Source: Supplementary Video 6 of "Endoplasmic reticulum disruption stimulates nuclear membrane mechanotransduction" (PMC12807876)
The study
The authors ask how the endoplasmic reticulum (ER), which is continuous with the nuclear membrane, affects tension in the inner nuclear membrane when cells are stressed. They use cultured human cells and wounded zebrafish larvae.

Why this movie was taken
It is the live-tissue test. A transgenic larva about 3 days old, heat-shocked earlier to switch on the markers, is anaesthetised and its tail fin is wounded with a 435 nm laser in hypo-osmotic medium (about 10 mOsm). Red is cPla2-mKate2, a nuclear enzyme that can bind the inner nuclear membrane; green is eGFP-KDEL, in the ER lumen. Latrunculin A was given beforehand to depolymerise F-actin, which prolongs the swelling response to injury. Maximum projections of spinning-disc confocal stacks, about 15 s apart; clock hh:mm:ss, wound at 00:01:15. Scale bar 50 µm. Box 1 marks cells within the wound region, box 2 cells just outside. The first frame is a two-colour overlay, the last shows cPla2 alone; the clock may restart between views.

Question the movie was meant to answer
What happens to ER shape and to cPla2 location after wounding, and does it depend on a cell's position?

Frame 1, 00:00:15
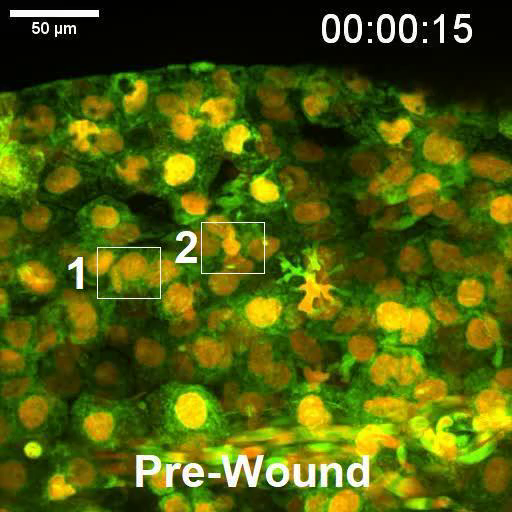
The larval tail fin is a thin fold of layered epidermis over a sparse mesenchymal core. Its intact epithelium normally keeps interstitial fluid, near 300 mOsm, separate from the roughly 10 mOsm bath. In each cell the ER lumen is continuous with the space between the two nuclear membranes, so ER sheets and tubules could lend membrane to a swelling nucleus, or fail to if that connection is lost. From other work, a breach lets water in, cells and nuclei swell, and the stretched inner nuclear membrane, together with calcium, recruits cPla2, which releases arachidonic acid that helps call in leukocytes. The laser wound will test whether ER shape and cPla2 binding change together, and whether cells in box 1 respond differently from those in box 2.

For now the barrier appears to be holding. cPla2 fills most nuclei diffusely, with no consistent bright rim, so little enzyme seems bound to the membrane. KDEL signal forms a fine, continuous meshwork around nuclei; its overlap with them probably comes partly from ER above and below in the projection. Expression varies from cell to cell, as is common with heat-shock transgenes. Several nuclei are lobed or indented, and one cell is branched, so odd shapes before injury cannot be credited to the wound; latrunculin might contribute.

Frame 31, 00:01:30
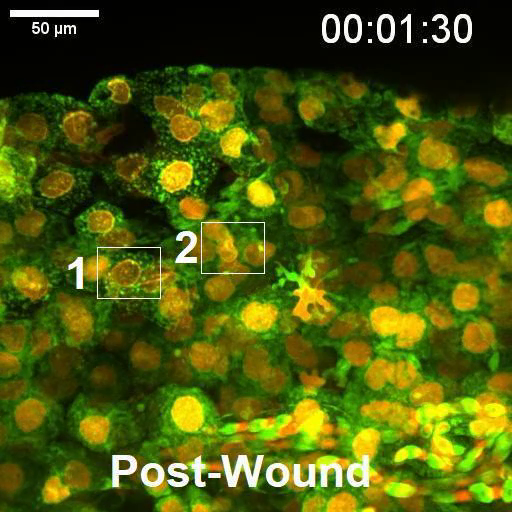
The wound has breached the epithelial barrier, and the cells around it respond within one or two 15 s intervals. Between the fin margin and box 1 the tissue pulls apart, leaving a hole by 01:30. At 01:15 cPla2 begins to outline nuclei near the wound and one small nucleus in box 2. In some deeper nuclei on the same side of the fin the interior dims by roughly a tenth and the edge is faintly outlined; most recover by 01:30, while nuclei near the wound, including box 1, keep sharp rims. Nuclei farther along the fin hardly change. In other wounded larvae, cPla2 binding passed through distant macrophages as a brief pulse but stayed on close to the wound [PMC12916771]. A brief osmotic or calcium signal could do this here too, with lasting swelling holding the enzyme near the wound, though neither is measured.

Near the wound the KDEL meshwork breaks into separate puncta, clearest at 01:30, so the ER is probably vesiculating and may no longer share membrane freely with the nucleus. Some lobed nuclei there have rounded up, as expected if swelling uses up their folds. In box 2 a cPla2 rim appears, but the ER has not obviously fragmented, so enzyme binding alone does not require ER breakup. Blood cells still stream through the deeper vessel, so circulation continues.

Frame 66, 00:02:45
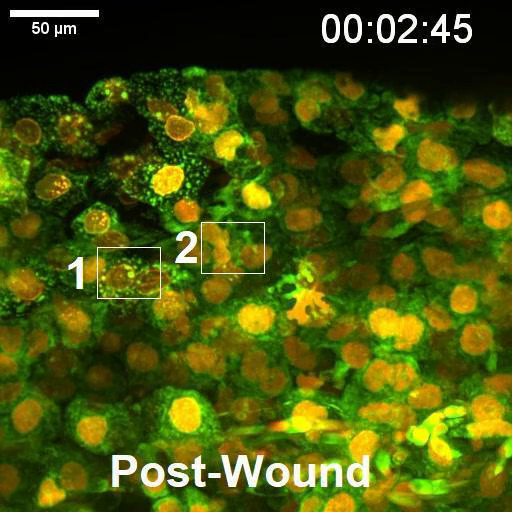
The injury response is narrowing to the cells at the wound. In box 2 the cPla2 rims seen at 01:30 have faded to diffuse nuclear signal, and the KDEL network there has not broken into dispersed puncta. The enzyme probably let go as a brief calcium signal subsided without enough sustained membrane tension to hold it.

In wound cells, including box 1, the ER stays fragmented, and its puncta grow coarser and brighter over the minute, suggesting that vesicles are swelling or fusing. Several nuclei there keep cPla2 rims, so binding outlasts the early widespread response where the ER is vesiculated. That fits a nucleus cut off from its ER membrane reserve, but stronger swelling or calcium entry near the wound could cause both changes.

Some wound nuclei also gain bright spots, and a few lose a clear outline. These may be ER vesicles overlapping in projection, or cPla2 clustering on membrane; envelope rupture is possible but not shown.

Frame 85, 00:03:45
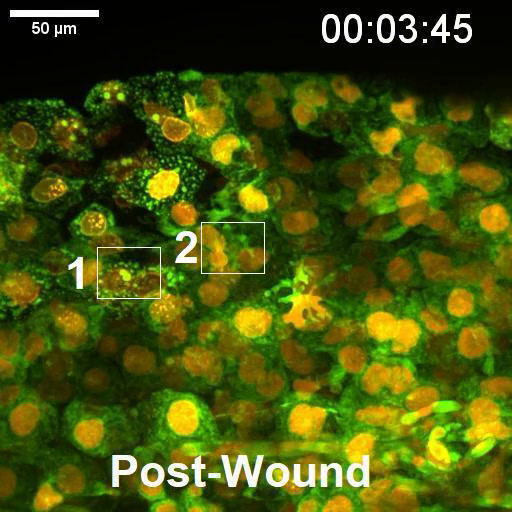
The system is settling into two local states rather than spreading. Cells at the wound keep a vesiculated ER, with no sign of the KDEL network re-forming, while box 2 cells keep a largely unfragmented ER and diffuse nuclear cPla2. The boundary between them has barely moved, so this looks like a response to local damage or swelling rather than a travelling signal.

A few KDEL bodies at the wound become larger and rounder, notably in a cell at the fin margin and in box 1, while most of the small beads around them persist. Some ER vesicles are probably fusing or swelling, though overlap in the projection could contribute.

Several wound nuclei still carry cPla2 rims two and a half minutes after injury, consistent with lasting membrane tension. The rim in box 1 is harder to trace, through overlying vesicles, partial release or a failing envelope, so retention is not uniform. A nucleus just below box 1 shows clearer bright spots. Deeper nuclei remain diffuse while blood cells still pass, so the fin beyond the wound appears viable.

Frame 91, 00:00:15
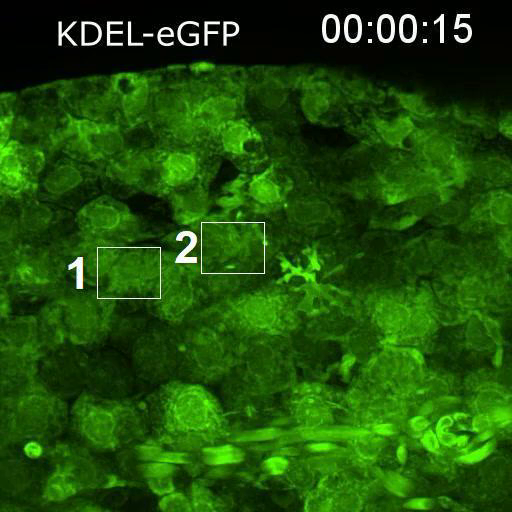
The tissue has not healed: the clock has restarted, and this is the same fin before wounding, now showing the ER alone. The epithelium forms a smooth, unbroken margin, and the cells in boxes 1 and 2 start with the same fine, unfragmented KDEL texture. Their later difference therefore arose after injury, rather than from ER that was already abnormal in box 1.

Without cPla2 overlaid, several cells show a thin KDEL ring around the nucleus merging into the surrounding meshwork, clearest in the cell above box 1. This fits an ER lumen continuous with the perinuclear space, the link through which the ER could supply membrane to a swelling nucleus, although a projection cannot prove continuity. The large KDEL-bright bodies seen at 03:45 near the margin and in box 1 are absent, so they formed after wounding. Some dark gaps between cells near the boxes already exist, probably low-expressing cells, so not every later gap reflects damage.

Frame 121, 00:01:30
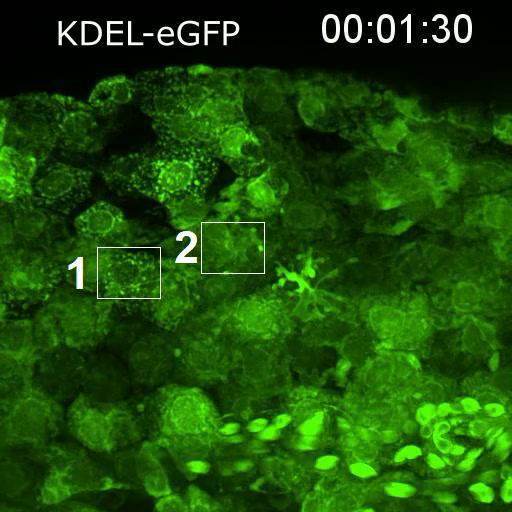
ER breakup is fast and follows injury: the KDEL network stays essentially unchanged up to 01:00, turns granular in box 1 and in cells above it at 01:15, and is clearly punctate by 01:30. Such speed favours physical vesiculation by water influx or calcium over slow ER-stress remodelling, though the two triggers cannot be separated here.

The wound itself opens in the same two intervals. Between the fin margin and the cells above box 1, KDEL signal falls by almost half at 01:15, as if a patch of cells lost its contents, and by 01:30 the tissue has parted there, with dark gaps totalling about 1,000 µm². One cell at the margin bulges outward beside the gap. Cells were probably destroyed by the laser and their neighbours retracted.

The nuclear envelope does not vanish with the peripheral ER. The cell above box 1 keeps a KDEL ring around its nucleus while its surrounding meshwork becomes beads, which fits a perinuclear lumen losing its connection to the ER, but does not prove it. Breakup also varies from cell to cell: a strongly beaded cell lies beside one with little fragmentation, so the trigger probably depends on each cell's own damage or swelling. Box 2 gains brighter patches but no dispersed beads.

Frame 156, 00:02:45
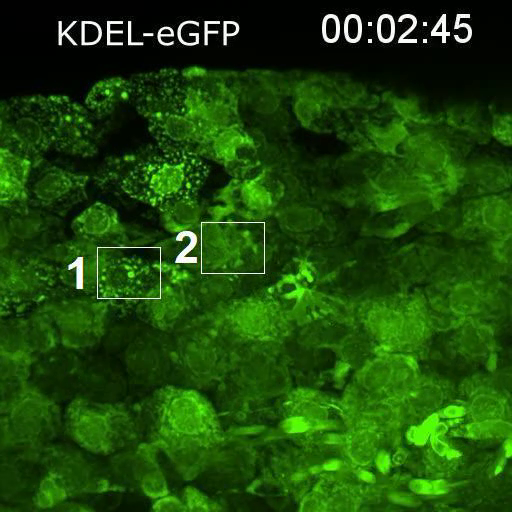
ER breakup is now giving way to the growth of selected vesicles. In box 1 the number of KDEL beads stays roughly steady after 01:30, but a few brighten and enlarge, including two neighbouring bodies over the edge of the nucleus, whose outline is lost among them. Swelling or fusion of ER vesicles would explain this. Between box 1 and the fin margin, the strongly beaded cell stays full of beads and its nuclear region stays KDEL-bright. Cells at the nearby fin margin become more clearly punctate and gain large round bodies, so fragmentation is not equally fast in every cell.

The small cell just above box 1 keeps its KDEL ring and bright pieces of peripheral ER. Its texture softens a little around 02:15 and is granular again by 02:45, so no network re-forms there. In neurons, fragmented ER was seen to refuse after about 20 minutes at the earliest [PMC2668765], so recovery within this interval would be unusual.

Box 2 still shows patches without dispersed beads. Beyond it, the branched cell extends a thick KDEL-filled arm and changes shape, so it is probably responding or moving. Bright patches in its lower processes were already there before injury and do not clearly show ER breakup.

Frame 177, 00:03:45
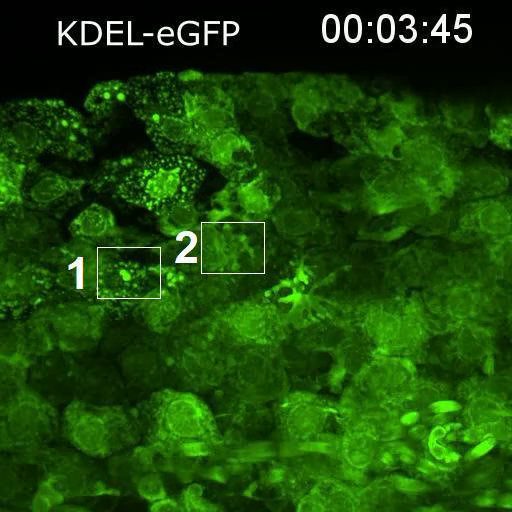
Growth of large KDEL bodies now dominates in the wound cells, with no new wave of ER breakup. In box 1, two neighbouring bodies join between 02:45 and 03:00 into one whose area is close to the sum of the two and which reaches about 6 µm across by 03:45, while the small beads around it change little in number. The rounded cell at the fin margin holds two compact, round bodies that also enlarge, and a neighbouring margin cell gains another. Joining of bodies with their area conserved favours vesicle fusion over swelling alone, though two vesicles pressed together in projection would look similar. The strongly beaded cell between the boxes and the margin stays vesiculated, so its network has not recovered.

The small cell above box 1 still has a nuclear ring and granular peripheral ER, and from about 03:15 KDEL puncta appear over its nucleus. ER lumen is therefore collecting at or in the envelope there, perhaps in membrane folds or closely apposed vesicles, rather than returning to a smooth network. The branched cell keeps its thick arm and separate bright patches. Box 2 keeps irregular KDEL patches without dispersed beads, leaving the local difference in place.

Blood cells continue to pass a curved cell that stays put in the deeper vessel region, so circulation persists there.

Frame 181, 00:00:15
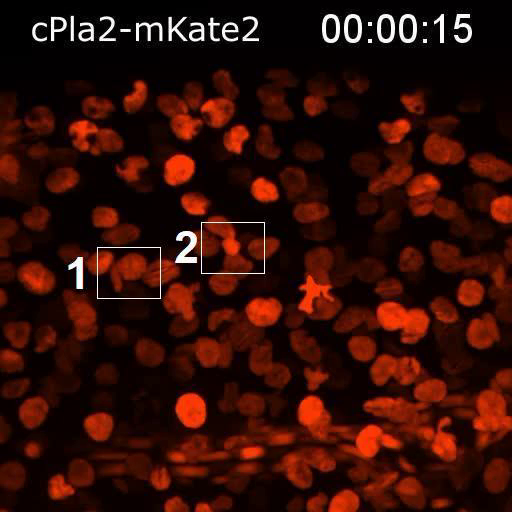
The tissue has not recovered: the clock has restarted on the same unwounded fin, now showing cPla2 alone. The enzyme is in its resting state, filling nuclei throughout the epidermis, including those in both boxes, without consistent bright rims. Little is therefore likely bound to the inner nuclear membrane, and the later rims in box 1 were not there beforehand. Brightness differs between nuclei, probably through uneven transgene expression, so rim contrast matters more than total signal.

Many envelopes appear slack. A nucleus at the edge of box 1 carries linear grooves, and several near the fin margin are notched or contain dark pockets. Such folds could be a membrane reserve that swelling must use up before tension rises, though some pockets may be nucleoli or vacuoles.

The branched cell's cPla2 is star-shaped, reflecting either a lobed nucleus or enzyme in the cytoplasm. With KDEL removed, this view can test whether the later bright nuclear spots are truly cPla2.

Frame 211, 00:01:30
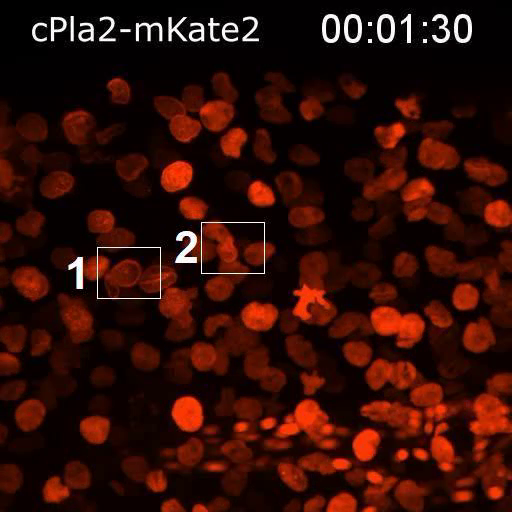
CPla2 leaves the nucleoplasm for the nuclear membrane within one or two intervals of wounding. Through 01:00 the enzyme stays diffuse; at 01:15 rims appear in both boxes, first on small nuclei, and by 01:30 the main nucleus in box 1 has a sharp rim around a dimmer interior, as redistribution predicts, though some enzyme could also be lost. With KDEL absent, these rims must be cPla2 itself. Box 2 keeps only a weaker outline around one small nucleus.

Near the fin margin, several notched or pocketed nuclei become smooth and rounded as they gain rims, consistent with swelling that uses up folds and then stretches the membrane. But the grooved nucleus at the edge of box 1 keeps a bright central line, so enzyme probably binds along a remaining fold, and complete unfolding is not required. The very bright nucleus in the most strongly beaded cell also starts to gain a thin rim by 01:30, although its brightness nearly hides it.

Deeper in the fin on the wound side, some nuclei look broader and flatter at 01:15, with interiors about a tenth dimmer, and most brighten again by 01:30; farther nuclei do not change. A weak, brief response therefore reaches beyond the wound, while lasting binding is local.

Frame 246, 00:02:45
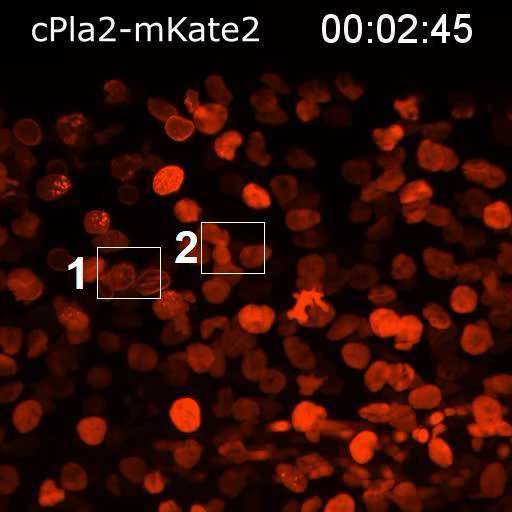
CPla2 in the wound region is passing from smooth rims to a mix of rims and discrete clusters. A paired nucleus near the fin margin keeps a sharp rim around a dim interior, while several nuclei above and below box 1 build up bright spots, clearest from about 02:15. With KDEL absent, these spots must be cPla2, and above box 1 they coincide with the KDEL-rich points of the same nuclei more than chance predicts, so the enzyme probably gathers on membrane folds or ER vesicles touching the envelope. Aggregation in damaged nuclei remains possible. One margin nucleus dims and turns speckled, as partial loss of enzyme or envelope failure would produce, and another narrows and brightens along one side from about 02:30, perhaps collapsing; neither cause is proven.

In box 1, the rim weakens and becomes granular, but the neighbouring nucleus keeps its groove line, so binding persists unevenly. Faint nuclei already present near the wound lose their even filling and become thin rings, one of them shrinking, so these rings are probably weakly expressing nuclei with bound cPla2 rather than blebs. The very bright nucleus of the most strongly beaded cell now carries a thin rim, so it binds enzyme too. Box 2 becomes diffuse, consistent with release, and deeper nuclei change little.

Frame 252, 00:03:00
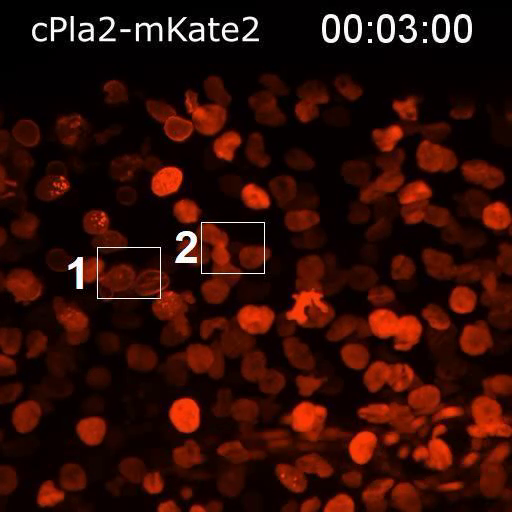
The wound response is holding steady over this single 15 s step. The paired nucleus near the fin margin keeps its cPla2 rim, the nucleus in box 1 keeps a weak, granular one, and its neighbour keeps the bright groove lines. Box 2 and most deeper nuclei stay diffuse, with no second round of binding, so there is no sign of a new signal spreading from the wound.

The bright cPla2 clusters above and below box 1 stay in the same nuclei and in much the same arrangement. Freely diffusing enzyme would even out within seconds, so this cPla2 is probably held on membrane folds or in aggregates, although exchange with a soluble pool cannot be excluded. The faint rings also persist where weakly labelled nuclei lay before, which supports reading them as nuclei whose remaining enzyme sits on the envelope.

Only the blood cells clearly change position, so flow continues in the deeper vessel.

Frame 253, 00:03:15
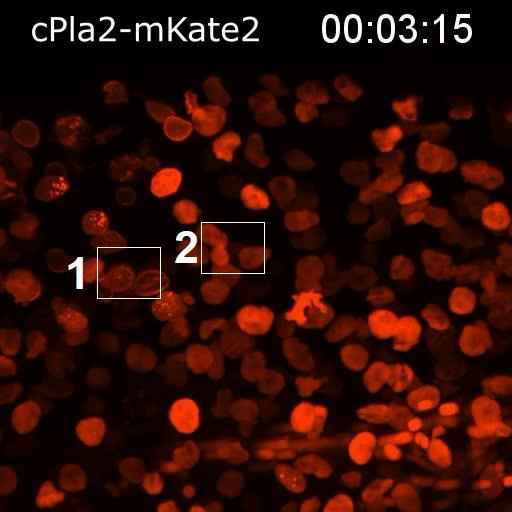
The tissue is holding its two states through another 15 s, and the only clear movement is in the blood. Margin nuclei near the wound keep their cPla2 rims, the paired one most sharply, and the bright clusters above and below box 1 stay in the same nuclei in nearly the same pattern. The box 1 nucleus looks marginally dimmer, but no more than frame-to-frame variation, and its neighbour keeps the groove lines. Two minutes after wounding, this persistence suggests that whatever holds the enzyme, membrane tension, calcium or aggregation, is changing slowly. Box 2 stays diffuse, so release there has not reversed.

In the deeper vessel, blood cells occupy new positions, some as streaks. One compact bright body now overlies a nucleus that was uniform at 03:00; it is probably a passing blood cell superimposed in the projection, not a new cPla2 cluster. Resident nuclei around it stay diffuse.

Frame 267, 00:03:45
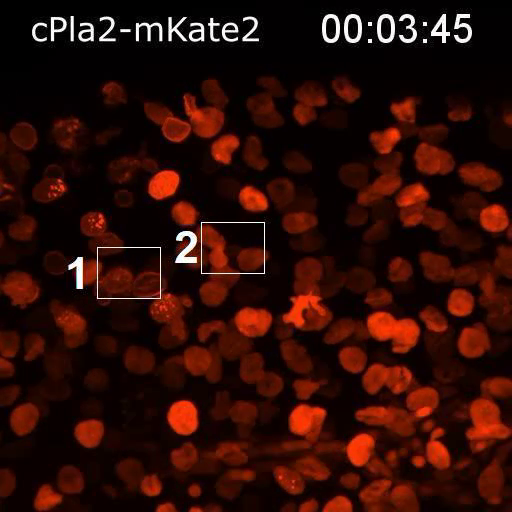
The wound response ends in the same two states, two and a half minutes after injury. The paired margin nucleus keeps its cPla2 rim, and the bright clusters stay in the same nuclei above and below box 1. In box 1 the rim remains weak and granular, while the neighbour's groove lines look a little softer, perhaps from slow release or slight refocusing. Box 2 stays diffuse, so its brief binding has not returned.

The compact body over a deeper nucleus was gone by 03:30, leaving that nucleus uniform, and another sits at its edge by 03:45. This supports a passing blood cell rather than a cPla2 cluster, and shows flow continuing.

Taken with the KDEL view, lasting cPla2 binding occurs mainly where the ER vesiculated. That fits nuclei deprived of ER membrane reserve and held under tension, but shared swelling, calcium or direct damage could produce both, and tension was not measured.

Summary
The larval fin epithelium separates body fluid from a very dilute bath, and each cell's ER lumen is continuous with the space inside its nuclear envelope. Until 01:00 the barrier held: KDEL formed a fine meshwork, and cPla2 filled the nuclei diffusely. After the 01:15 wound, tissue near the margin parted, opening dark gaps of about 1,000 µm² by 01:30, and cells responded within one or two 15 s intervals. cPla2 moved to nuclear rims and some notched nuclei rounded up, while the ER turned granular and, by 01:30, broke into beads near the wound. Some deeper nuclei responded weakly and briefly. Water entry and calcium probably drove this, though neither was measured. By 02:45 box 2 had released its brief cPla2 binding. Wound nuclei kept rims or formed bright clusters, while most ER beads persisted and a few grew into large bodies, two of them joining in box 1 by 03:00. Through 03:45 the two zones stayed distinct and blood kept flowing. In other work, membrane-bound cPla2 releases arachidonic acid [PMC12916771], which helps call in leukocytes; no recruitment was seen here.

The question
Partly answered. The movie clearly shows position dependence: near the wound, including box 1, the ER vesiculates and cPla2 binds nuclear membranes for minutes; in box 2, the ER forms patches without dispersed beads and binding is brief. The ER view from 01:00 to 01:30 and the cPla2 view at 01:30, 02:45 and 03:45 show this, with 00:15 as baseline. Box 1's rim weakens late, and not every wound cell responds alike. Whether ER breakup causes the binding remains open: both changes begin within the same one or two intervals, tension was not measured, and swelling, calcium or laser damage could produce both. In the study's cultured cell under hypo-osmotic shock (Supplementary Video 1), the ER is already broken when cPla2 is still mostly nucleoplasmic, and strong rims follow one minute later, an order this movie is too slow to test. This is one larva under latrunculin.

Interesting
First, the most strongly beaded cell, between box 1 and the margin, has a nucleus so bright that it looks diffuse, yet it gains a thin cPla2 rim by 01:30 to 01:45 and keeps it to 03:45. The pairing of ER breakup with lasting binding therefore holds even there, and high expression can hide a rim. I am fairly sure of the rim, not of its cause; single-plane imaging with a calcium sensor and a membrane-tension probe would help.

Second, cPla2 gathers in lasting clusters in several wound nuclei, and along a groove beside box 1. In the small cell above box 1, KDEL puncta also appear over the nucleus at the clusters by 03:15, so the enzyme may sit on folds of the envelope or on ER vesicles pressed against it. The overlap is clear in two nuclei and weaker in others; projection could contribute. Photobleaching recovery with an inner-membrane marker, or correlative electron microscopy, would distinguish folds, vesicles and aggregates.

Third, several faint nuclei near the wound become thin cPla2 rings, one of which shrinks, while a margin nucleus narrows and brightens from about 02:30. Swelling is thus not the only fate of wound nuclei; some may be losing contents or collapsing. I am moderately sure of the shape changes, and longer movies with a DNA and an envelope-rupture marker would test the cause.

